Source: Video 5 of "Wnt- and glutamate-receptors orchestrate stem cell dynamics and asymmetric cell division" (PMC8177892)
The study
The authors remove or block Wnt-pathway components and glutamate receptors in single mouse embryonic stem cells, and test how the cells contact, hold and respond to a local Wnt3a source. They call the cells' thin signalling protrusions cytonemes.

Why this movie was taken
It shows the protrusions of cells without β-catenin (βKO), a downstream effector of the Wnt pathway; companion movies show wild-type cells and other knockouts. β-catenin was deleted by 3 days of 4-hydroxy-tamoxifen, which activates an inducible Cre. Cells were plated about 4 h before imaging; no Wnt3a beads are mentioned for this imaging. CellMask Deep Red stains the plasma membrane, shown in inverted greyscale (darker means more stain). Spinning disk confocal, 40x, one image every 10 s for 10 min. Clock in min:s; scale bar 10 µm. The file opens on a wider view with clock and scale bar and ends on an enlarged view without them; yellow boxes mark contrast-enhanced magnifications. The number and order of sequences, and whether they show the same cell, are not stated.

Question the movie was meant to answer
What do the protrusions of cells lacking β-catenin look like, and how, if at all, do they change over minutes?

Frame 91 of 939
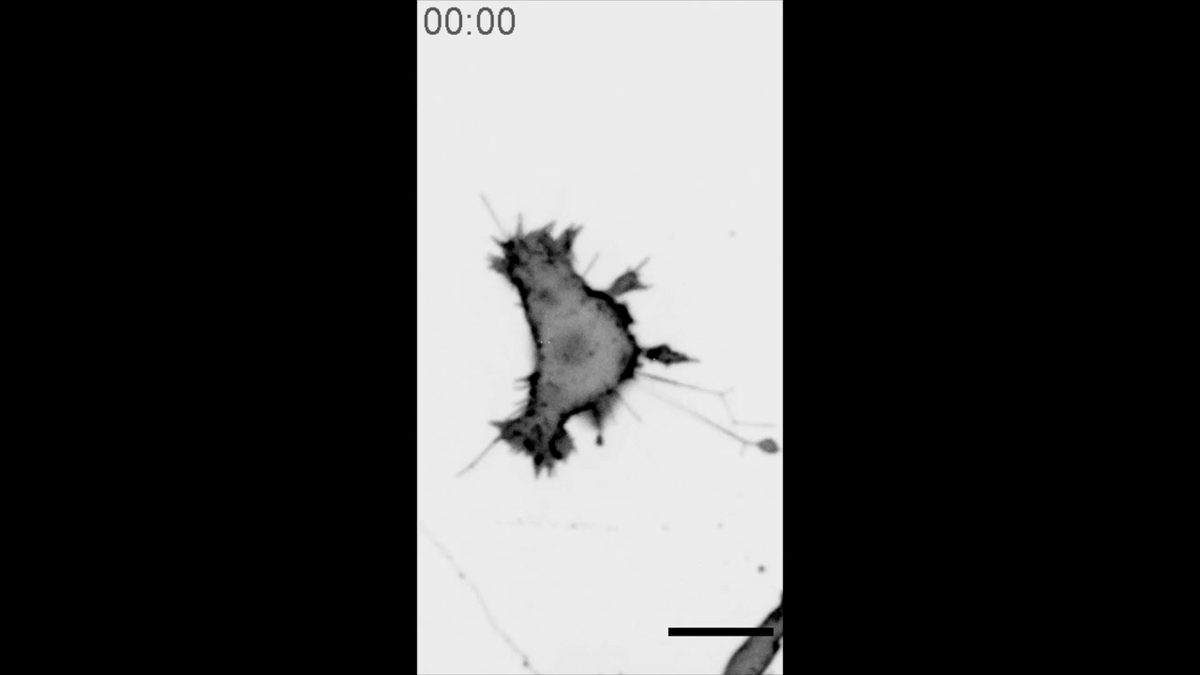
This is a single mouse embryonic stem cell lacking β-catenin, about 24 µm long and spread on its substrate, with the edge of a neighbour at the corner of the field. In Wnt-responsive cells, Wnt3a binding to Frizzled and LRP5/6 stabilises β-catenin, which then drives TCF-dependent transcription; β-catenin also links cadherins to actin at cell junctions. Embryonic stem cells reach toward their surroundings with thin protrusions, and in earlier work about 60% of these were actin-based and carried Wnt receptors (PMC7132109); the study calls its thin signalling protrusions cytonemes. With no Wnt3a bead mentioned here, the movie tests whether a cell without this effector still builds and remodels protrusions, not whether it captures ligand.

The knockout cell clearly can make them. CellMask outlines two spread, spiky ends joined by a concave edge, a shape consistent with tension between adhesive poles. The opposite, convex margin carries short spikes, two broader stalked extensions and two processes reaching roughly 15 µm. One is sharply kinked with a small side branch, suggesting it is pinned to the substrate at its bends; the other has a short branch near a swollen tip. These could be actively extended cytonemes, or retraction fibres left as the margin withdrew; a single frame cannot distinguish them, nor show whether they are growing.

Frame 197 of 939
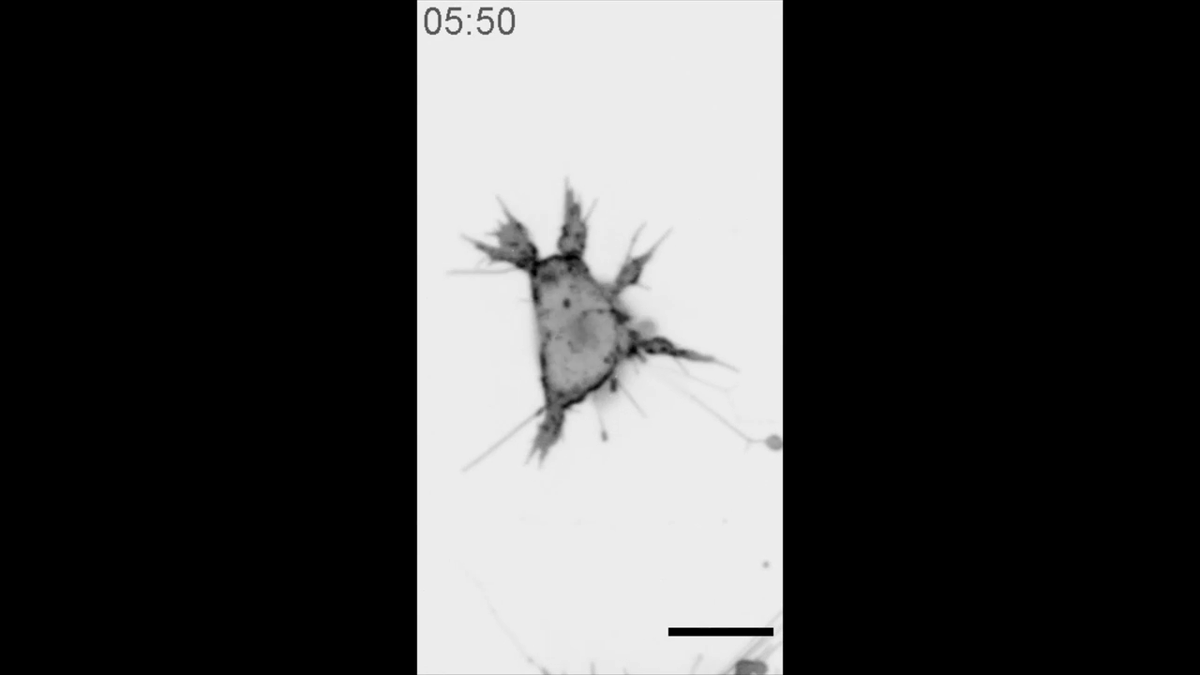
The β-catenin knockout cell is drawing its broad poles inward while remodelling its protrusions, so losing this effector has not frozen the protrusive machinery. One spread end splits within two minutes into two stalked, spiky fans; the other shrinks, then sends out a single narrow extension. As the body withdraws, the concave edge straightens, probably through actomyosin contraction.

Two kinds of protrusion now separate. The straight fibre at the shrinking pole roughly doubles to about 10 µm while its tip stays put, so it lengthens because the cell retreats, like a retraction fibre. The swollen-tipped process also stays anchored. The neighbour at the edge of the field supports this reading: from about 2:20 its broad end pulls back and leaves several straight fibres spanning the vacated ground. By contrast, the stalked extension on the convex side advances about 6 µm by 3:50, pulls back, then partly regrows, probably driven by actin assembly. A thin process beside the split pole appears within the last minute.

Stained puncta accumulate in the body, possibly endocytosed membrane. With no ligand source described, this exploration cannot show Wnt engagement.

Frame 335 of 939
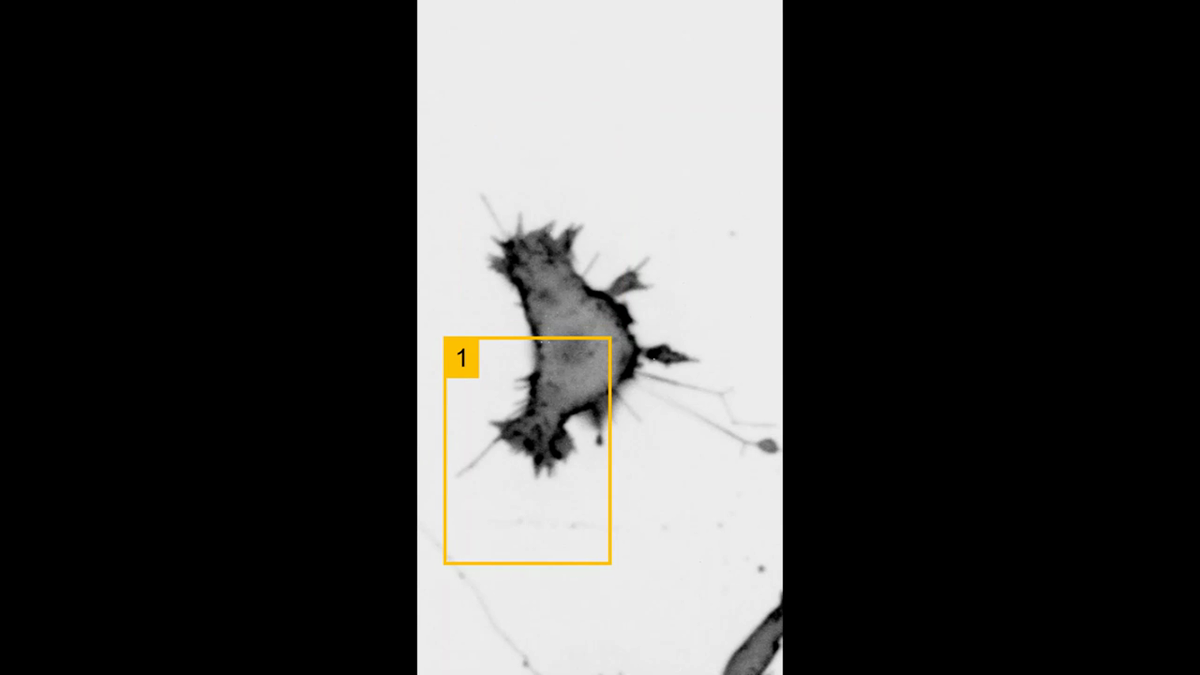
Up to the end of the recording at 10:00 the β-catenin knockout cell keeps rebuilding its arms, so protrusive turnover continues without this effector. One pole swells from a narrow extension into a spiky fan by 7:10, narrows by 8:20, then opens a small new fan in the last 20 s, probably bursts of branched-actin spreading separated by contraction or lost adhesion. The split pole keeps dividing, and one arm reaches sideways about 10 µm by 9:40. The thin process that appeared beside that pole is gone by 7:10, a lifetime of a few minutes at most.

The anchored processes are not static. The straight fibre at the first pole stays attached, and the swollen tip holds, but at about 6:40 its shaft leaves its straight course within 10 s and joins the bend of the kinked process, so one bent strand now links tip and cell. Two taut fibres probably zipped together, or one shifted at its base and caught on the other; either suggests tension rather than growth. Puncta remain in the body while membrane stain fades, probably through bleaching or focus.

The compact, two-ended cell now shown is the start of the recording again, since its shape and kinked process match the opening; it has not re-spread.

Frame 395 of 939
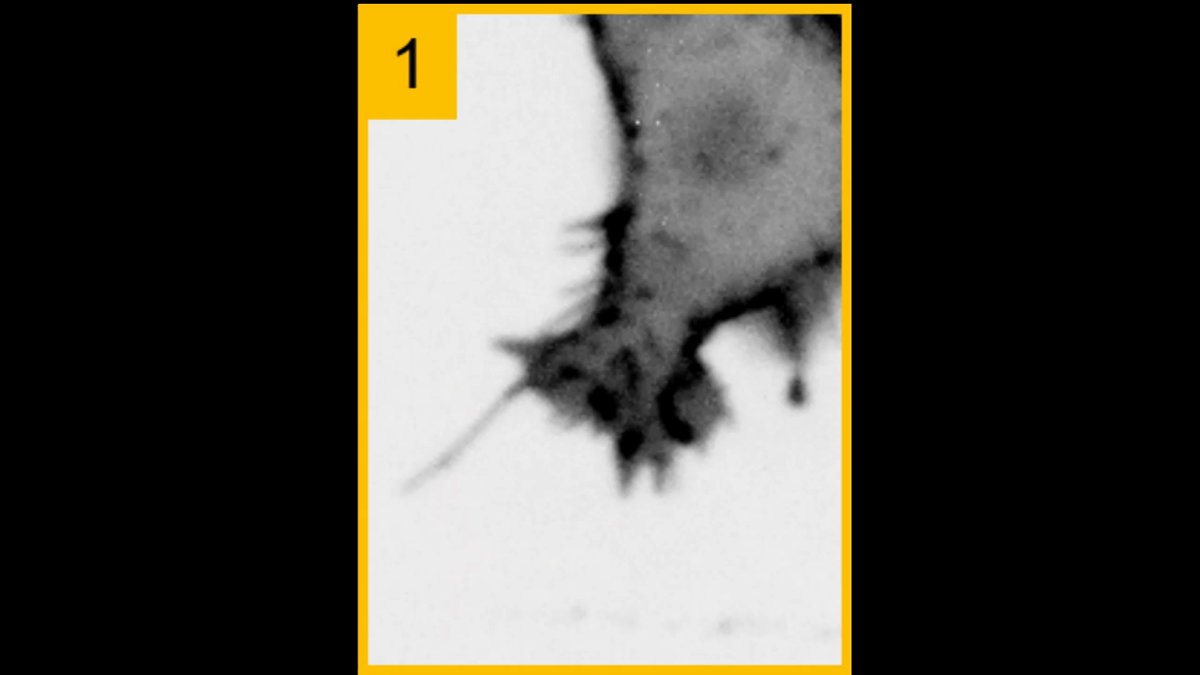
The β-catenin knockout cell has not visibly changed: its outline and protrusions match the previous view, so this is the same early state enlarged, and it says nothing yet about turnover.

The enlarged pole does show that a cell without β-catenin builds several kinds of protrusion side by side. Its free margin bears short, tapered spikes, probably filopodia-like actin bundles, while a row of fainter spikes about 2 µm long lines the concave edge. One thin, nearly straight fibre reaches about 5 µm from the pole, and a separate triangular base narrows to a bulb-tipped stalk. The bulb could be membrane gathered at an attached tip or left behind as the margin withdrew.

CellMask is patchily dense within the pole and along the cell edge, probably where membrane folds into ruffles or stands steeply, though stained vesicles could contribute. Membrane stain alone cannot identify the cytoskeleton inside these protrusions or show whether they act as cytonemes.

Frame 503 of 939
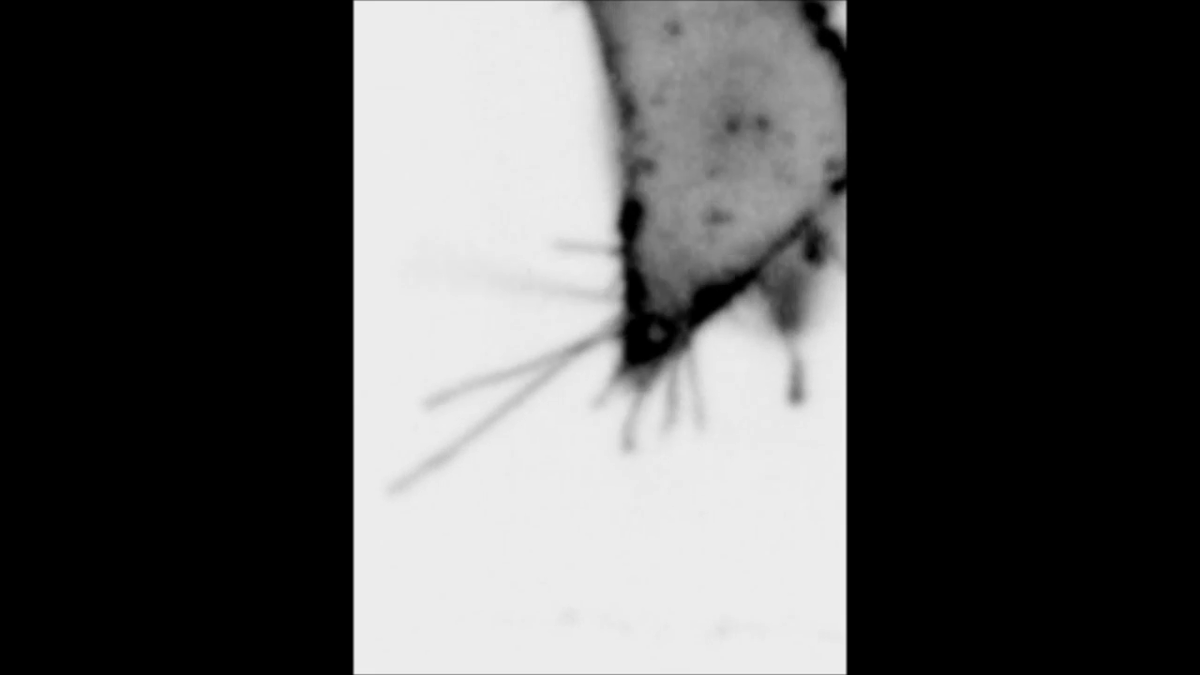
The β-catenin knockout cell withdraws its spread pole and leaves thin membrane fibres behind. This enlarged replay shows the collapse seen earlier, so it is not an independent repeat. The broad, spiky pole first rounds into a smoother lobe, then shrinks to a dense point, probably because adhesions release under actomyosin tension and slack membrane folds as it is gathered in. The straight fibre grows from about 5 to 8–9 µm, mostly because its base recedes while its tip barely moves, strengthening its reading as a retraction fibre. The bulb-tipped stalk also stays anchored, and several fibres now fan from the tip.

Other processes are mobile. Fine extensions appear and disappear on both sides of the pole, and a second fibre of about 6 µm now lies beside the anchored one, either newly extended or swung into place. A faint, blurred process may be moving or out of focus. Protrusions lacking β-catenin therefore include both passive tethers and dynamic, possibly exploratory extensions. More puncta in the body are consistent with endocytosis.

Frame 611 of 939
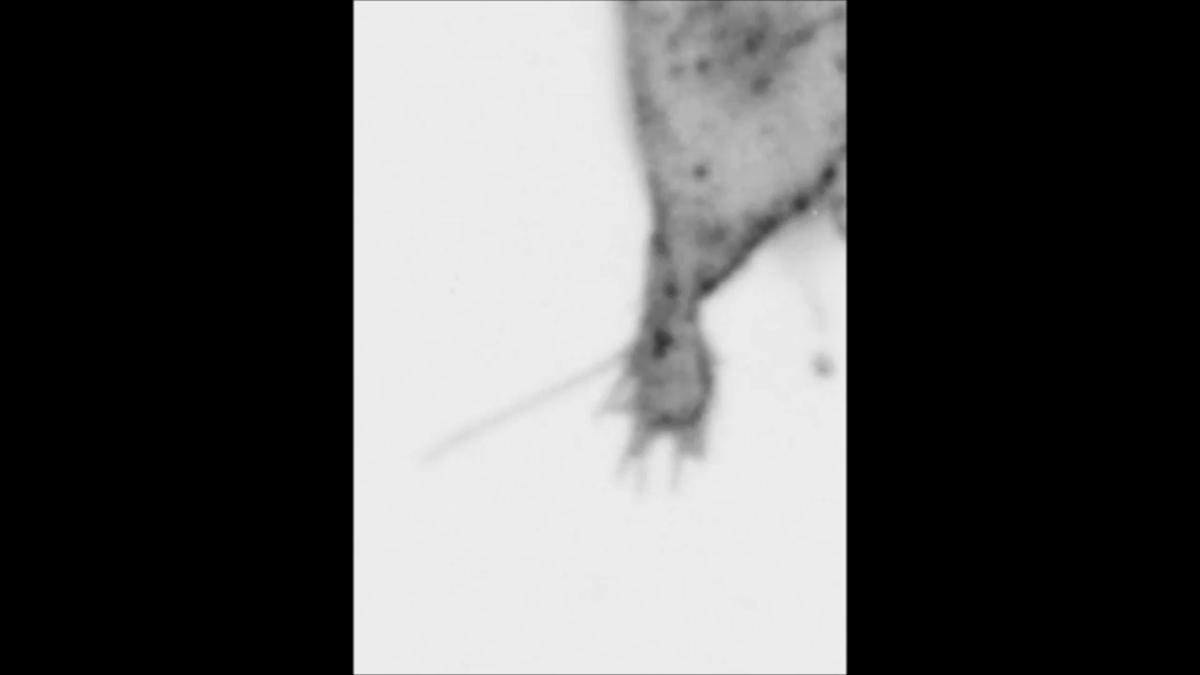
The β-catenin knockout cell re-extends the pole it had gathered in, so withdrawal is reversible without this effector. This enlarges the burst seen earlier. A narrow arm emerges along the fanned fibres, widens into a spiky paddle, rounds up with a densely stained rim, then narrows again. The paddle probably spreads by branched-actin growth, its dark rim marking a ruffle before partial retraction. The dense pole tip clears as the arm emerges, consistent with folded membrane being unfolded to cover it, although overall fading contributes.

Side spikes are brief: the second fibre vanishes early, a pointed extension comes and goes on one flank, and thin spikes reach toward the bulb-tipped stalk, one appearing to touch its bulb, then disappear. A rounded, densely stained lobe beside that stalk is equally transient, perhaps a ruffle or bleb.

The long straight fibre persists but shortens to about 7 µm as the arm advances around its base. Its tip keeps its place relative to debris on the substrate, once slow drift of the whole field is allowed for, so it remains anchored and shows neither outgrowth nor slippage.

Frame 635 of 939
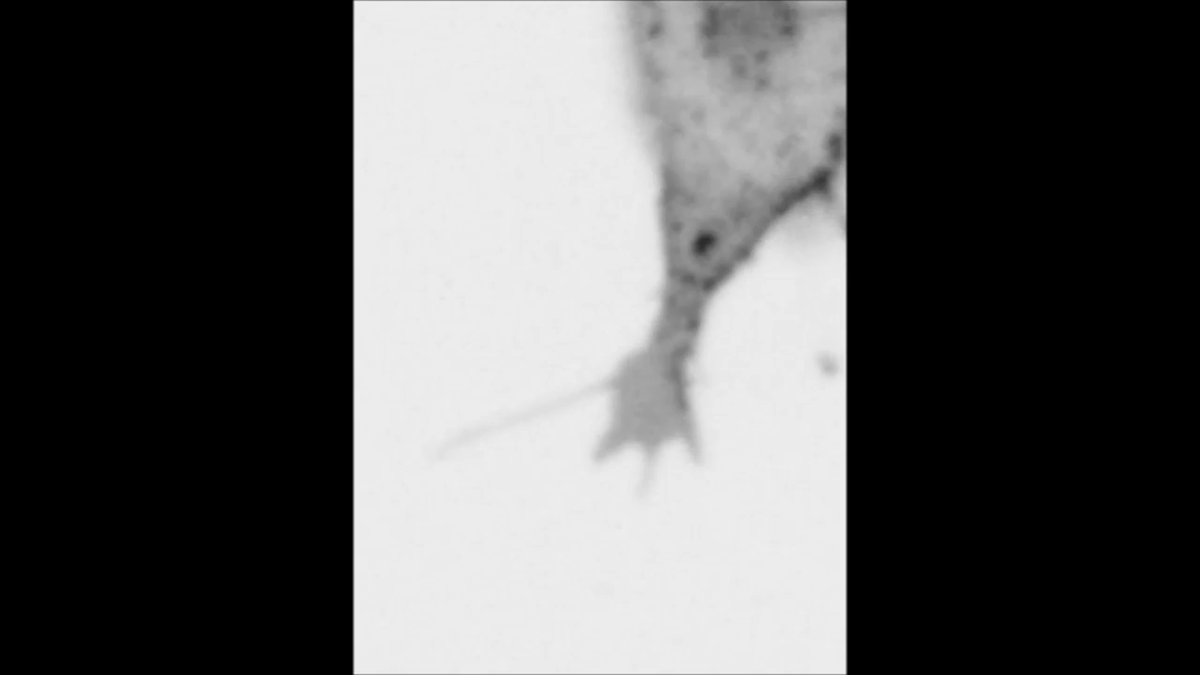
The β-catenin knockout cell finishes gathering in the ruffled paddle, then rapidly replaces it with a flat fan, completing another retraction–protrusion cycle. The paddle's dense rim collapses into a narrow, puncta-rich arm that leaves several fibres at its tip. A smooth sheet then fills in among them, probably through branched-actin growth. Its even CellMask stain suggests a thin lamellipodium pressed to the substrate rather than folded membrane. The sheet sharpens into three points with concave edges between, consistent with adhesive corners under tension. One thin spike keeps its tip in place throughout, so a fibre left by retraction may guide the next advance.

The long fibre shortens further as its base moves outward with the fan; its tip shifts little. The bulb stays put, but its stalk becomes indiscernible, perhaps thinned, defocused or broken. A large, dense punctum appears behind the arm, possibly internalised ruffle membrane (macropinocytosis), though its origin cannot be traced.

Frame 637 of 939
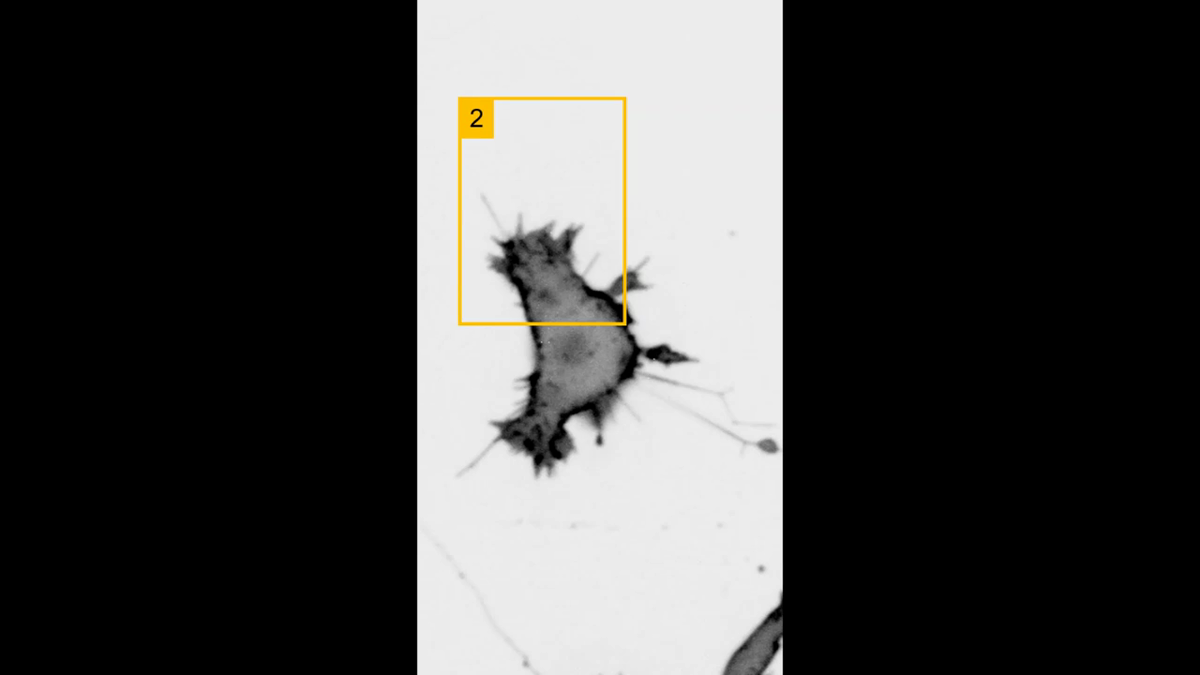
The β-catenin knockout cell has not re-spread; its outline, kinked process and bulb-tipped stalk match the opening, so this is the same early state and adds no new dynamics. Attention now shifts to the opposite pole, which earlier split into two stalked fans and can show whether the knockout cell's two ends remodel alike.

Here that pole is still one broad sheet. Its margin draws out into tapered spikes with scalloped edges between them, probably actin bundles or adhesive points under tension, and patchy CellMask suggests folded membrane. A straight fibre of about 5 µm projects from one corner, resembling the anchored fibre at the other pole, but only its later behaviour can show whether it is a tether or an outgrowth. A finer spike and a stalked, fan-tipped extension arise from the adjoining convex flank.

A long beaded strand lies apart from the cell, possibly a neighbour's process or membrane left by a migrating cell.

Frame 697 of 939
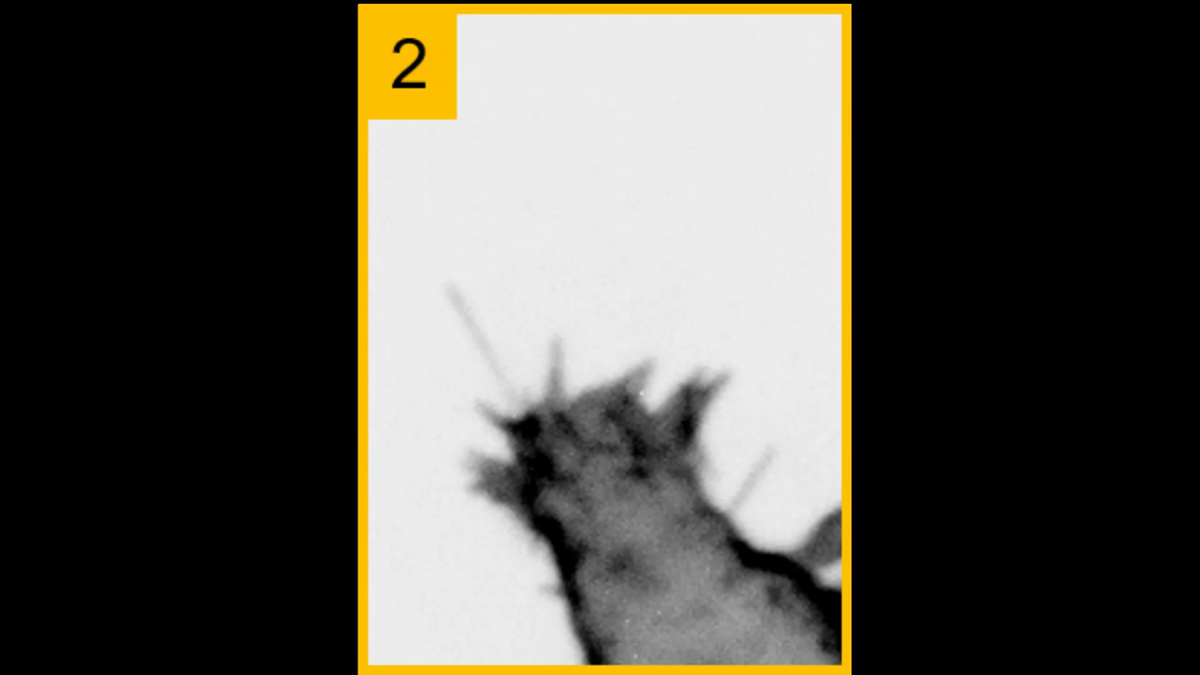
The β-catenin knockout cell has not visibly changed: this is the same early state with its second pole enlarged, so it adds structure but no dynamics.

This pole, like the other, builds several protrusion types without β-catenin. Its front margin is paler than the densely stained sides, consistent with a thin, flat lamella between steeper flanks, while dark patches behind it probably mark folded or ruffled membrane. Broad-based spikes taper from the sheet, and one corner is already forked and set off by a deep notch, a possible start of the later split. The unbranched fibre of 4–5 µm and the finer flank process of about 2 µm are faint and lack swollen tips; stain alone cannot say whether they are growing or tethered.

The concave edge is nearly bare beside this pole, so the row of spikes noted earlier is concentrated near the other pole rather than spread along the whole edge.

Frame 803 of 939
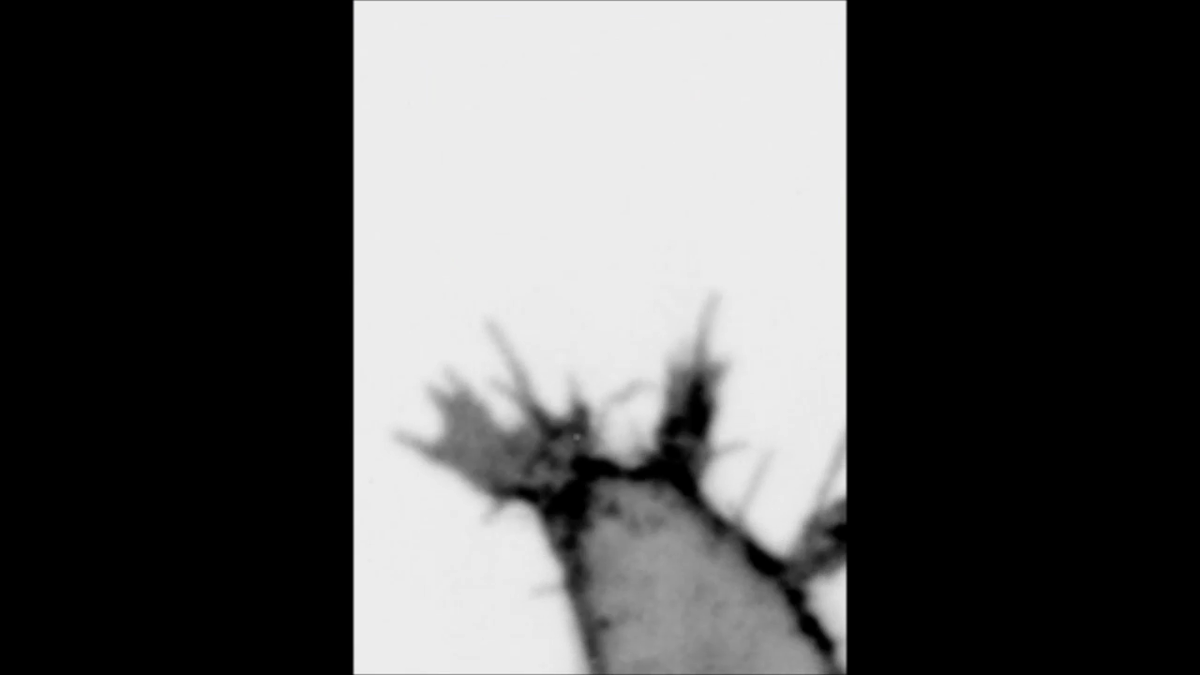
The β-catenin knockout cell splits its second pole by withdrawing the margin between two corners while keeping and rebuilding the corners as arms. This enlarges the split already noted. The central sheet first becomes a smooth, densely stained edge, then recedes about 2–3 µm and flattens, probably as adhesion weakens and contraction gathers membrane into the rim. The forked corner beside the notch becomes one arm, supporting the notch as the split's starting point.

The arms then cycle out of step. One collapses into a dense base with several fibres, then spreads a pale, spiky fan, probably by branched-actin growth, while the other opens into a fan before narrowing and darkening, with a long spike at its tip. Protrusion therefore seems locally controlled.

The short flank process keeps its tip in place throughout, as a tether would. The longer corner fibre holds at first but is then lost or swings inward, so it is less firmly anchored. A thin, curved strand appears between the arms late on.

